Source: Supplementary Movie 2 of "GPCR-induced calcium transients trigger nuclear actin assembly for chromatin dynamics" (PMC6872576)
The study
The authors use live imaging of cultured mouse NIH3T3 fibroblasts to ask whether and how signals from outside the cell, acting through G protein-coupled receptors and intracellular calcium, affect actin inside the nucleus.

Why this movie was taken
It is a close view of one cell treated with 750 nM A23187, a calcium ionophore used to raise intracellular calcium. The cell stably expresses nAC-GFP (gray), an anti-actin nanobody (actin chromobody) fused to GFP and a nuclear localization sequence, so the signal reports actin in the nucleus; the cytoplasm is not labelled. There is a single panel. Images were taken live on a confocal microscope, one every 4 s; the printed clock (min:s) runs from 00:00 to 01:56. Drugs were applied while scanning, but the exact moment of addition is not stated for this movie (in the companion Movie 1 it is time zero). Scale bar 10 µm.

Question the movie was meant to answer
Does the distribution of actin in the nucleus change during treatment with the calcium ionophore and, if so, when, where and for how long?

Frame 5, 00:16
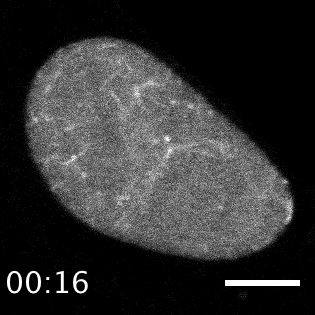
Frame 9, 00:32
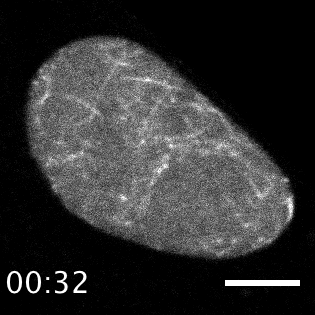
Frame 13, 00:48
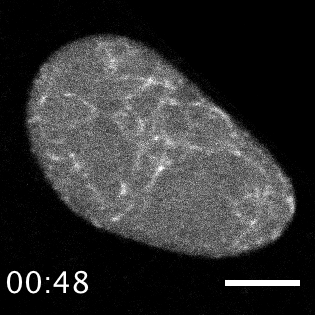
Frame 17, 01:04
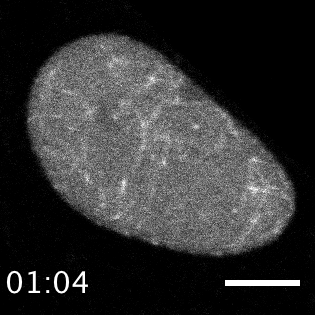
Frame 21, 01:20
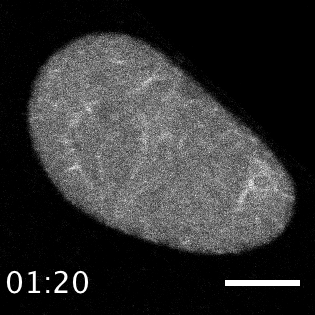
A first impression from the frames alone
The first two sites to assemble actin are also among the last to carry it. Seen: the first strand forms beside the straighter long side at 00:04, and the first central focus at 00:08. Late in the decline, an oblique strand occupies nearly the same side site (about 01:00 to 01:28). A focus also brightens at 01:32 to 01:52 close to the original central site; allowing by eye for slow drift of the nucleus, it lies within roughly 1 µm on the printed bar. A diffuse small mesh at the central site at 01:20 to 01:28 precedes this focus, although the bright central strand had broken up by 01:00 to 01:04. The notes treat the late structures as residual nucleation and do not link them to the starting sites. Inference: filament assembly may use fixed sites, such as anchored nucleators, chromatin gaps or envelope folds, that stay competent through the response. With many foci in view, chance overlap is a real alternative.

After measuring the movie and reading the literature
Nuclear actin: one early site brightens again late
During a brief calcium-triggered burst of actin inside one cell's nucleus, a late actin spot brightened close to one early spot, but most early spots were not among the last and, over five nuclei, only 6 of 31 early spots lay near a late one where about 4 were expected by chance.

What came out against the claim first: across five nuclei, 6 of 31 early actin sites lie near a late one, 4.3 expected by chance (p 0.25). The decisive test, a second calcium pulse with a tagged nucleator in 3D, cannot be run on these movies.

A calcium ionophore makes this fibroblast nucleus build an actin mesh within about 16 s and lose most of it by about 90 s. The first reader proposed that the first two places to build actin are also among the last to carry it, perhaps through fixed nucleators.

I aligned frames to the nuclear outline and mapped every focus. One of the two sites fits. A mid-nuclear focus appears at 8 s, becomes the junction of the large central strand, weakens at about 64-88 s, and is compact and bright again at 92-116 s, mostly 4-7 pixels from the start. In the gap it stays above most random positions (percentile 74-93), so a full disappearance is not shown. The side strand is continuously present from 16 to 88 s, turns, and ends before other structures. Neither was first: frame 1 already has a brighter focus, also printed in Fig. 1a, that fades by 16 s without a later peak there.

For the six sites of the first three frames, overlap with late sites is 1-2 of 6 (p 0.11-0.30). If a weak estimate of interior shift is applied it is 2-3 of 6 (p 0.014-0.11), which favours the claim in this nucleus; several variants were tried, uncorrected. The same test detects overlap between neighbouring times, but six sites give little power. Four other nuclei together give 4 of 17, 3.2 expected. In one, the matching focus is visible in 58 of 60 frames, so persistence or focal-plane movement can look like reuse.

Whole-image similarity to the early frames only declines with time, with no late rebound, here and after thrombin. I infer slow turnover in shared nuclear spaces. The cause is untested: no nucleator, lamin or DNA is labelled here.

The paper compares no early and late positions in Figs 1-3 or its text; it reports initiation mainly at the inner nuclear membrane and simulates stochastic appearance. The nearest idea elsewhere is calcium-receptor microdomains.

Distances are uncertain: the nucleus is 3.55 bars long here but about 1.75 in Fig. 1a, both stated as 10 um.

Conclusion: one local re-brightening in one nucleus; no general rule.

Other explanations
1. Fixed sites that remain able to assemble actin (about 15% for the central site, about 5% as a general rule). For: the central re-brightening; (69,135) shows again at frame 22; shift-corrected overlap p 0.014-0.045; an interior lamin/INF2 peak in Fig. 3a. Against: the brightest first focus is not reused; other nuclei 4 of 17 vs 3.2 expected; mid-response sites match late ones as often (0.176 vs 0.143 for early sites).
2. A long-lived focus moving through the single optical section (about 15% for the central site). For: Movie 1 left nucleus keeps a central focus in 58 of 60 frames, with no local excess of cytoplasmic probe; here the nucleus drifts about 9 px, area falls about 3% and a dark spot comes into view late. Against: nothing at the site in frames 1-2, and it rises with the response. No z-stack, so not excluded.
3. Noise or file artefact (under 3%). Scores of 7-11 over several frames, no duplicated frames, at most 31 saturated nuclear pixels.

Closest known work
Nearest: PMC6872576 (source, opened): same movie, transient nuclear actin, initiation at the inner nuclear membrane. Left as new: only the return of brightness at one interior site in one nucleus.
PMC13254598 (opened by passages): EGF and nuclear IP3/calcium give a transient actin nucleoskeleton; proposes assembly restricted to microdomains near IP3-receptor clusters, the closest stated idea to fixed sites, but inferred and with another stimulus.
PMC11549082 (opened by passages): same lab and trigger; SUN2 and INF2 associate at the nuclear envelope, a candidate anchored nucleator; no site-by-site recurrence in the passages read.
PMC4577826 (opened by passages): DNA-damage filaments, clusters and nucleolus-associated filaments; different trigger.
PMC10885181 (opened, search words not found): review. PMC9243388 (search hit only): nuclear-envelope invaginations.

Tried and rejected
Tests the claim needs. Registration with random-position overlap: run, mostly not significant, but significant in some shift-corrected variants. Other nuclei: run, negative. Second pulse at the same sites, tagged INF2/lamin/DNA and fast 3D: cannot be run on these files.
Against my reading: shift-corrected p 0.014-0.045; local chance 0.02-0.065 for a late peak as close as the central one, before correction for choosing that site; whole-map correlation p<0.001 against shifted images, discounted because it occurs after thrombin and survives removal of bright pixels; few early sites, so low power.
Against the claim: long-gap returns (6 frames or more) occur at 21 of 94 sites here and 12 of 97 after thrombin, so return is not special to first sites.
My earlier wording that the central site fell to background was too strong and is withdrawn. Early sites are occupied in more frames (8.5 vs 3.2) but also have more frames in which to be seen. Colocalisation of actin with Movie 7 lamin spots was not measured. The a check radius used printed scales, and the doubtful bars of Movies 2 and 4 make it probably half as large in those two nuclei; random controls used the same radius.

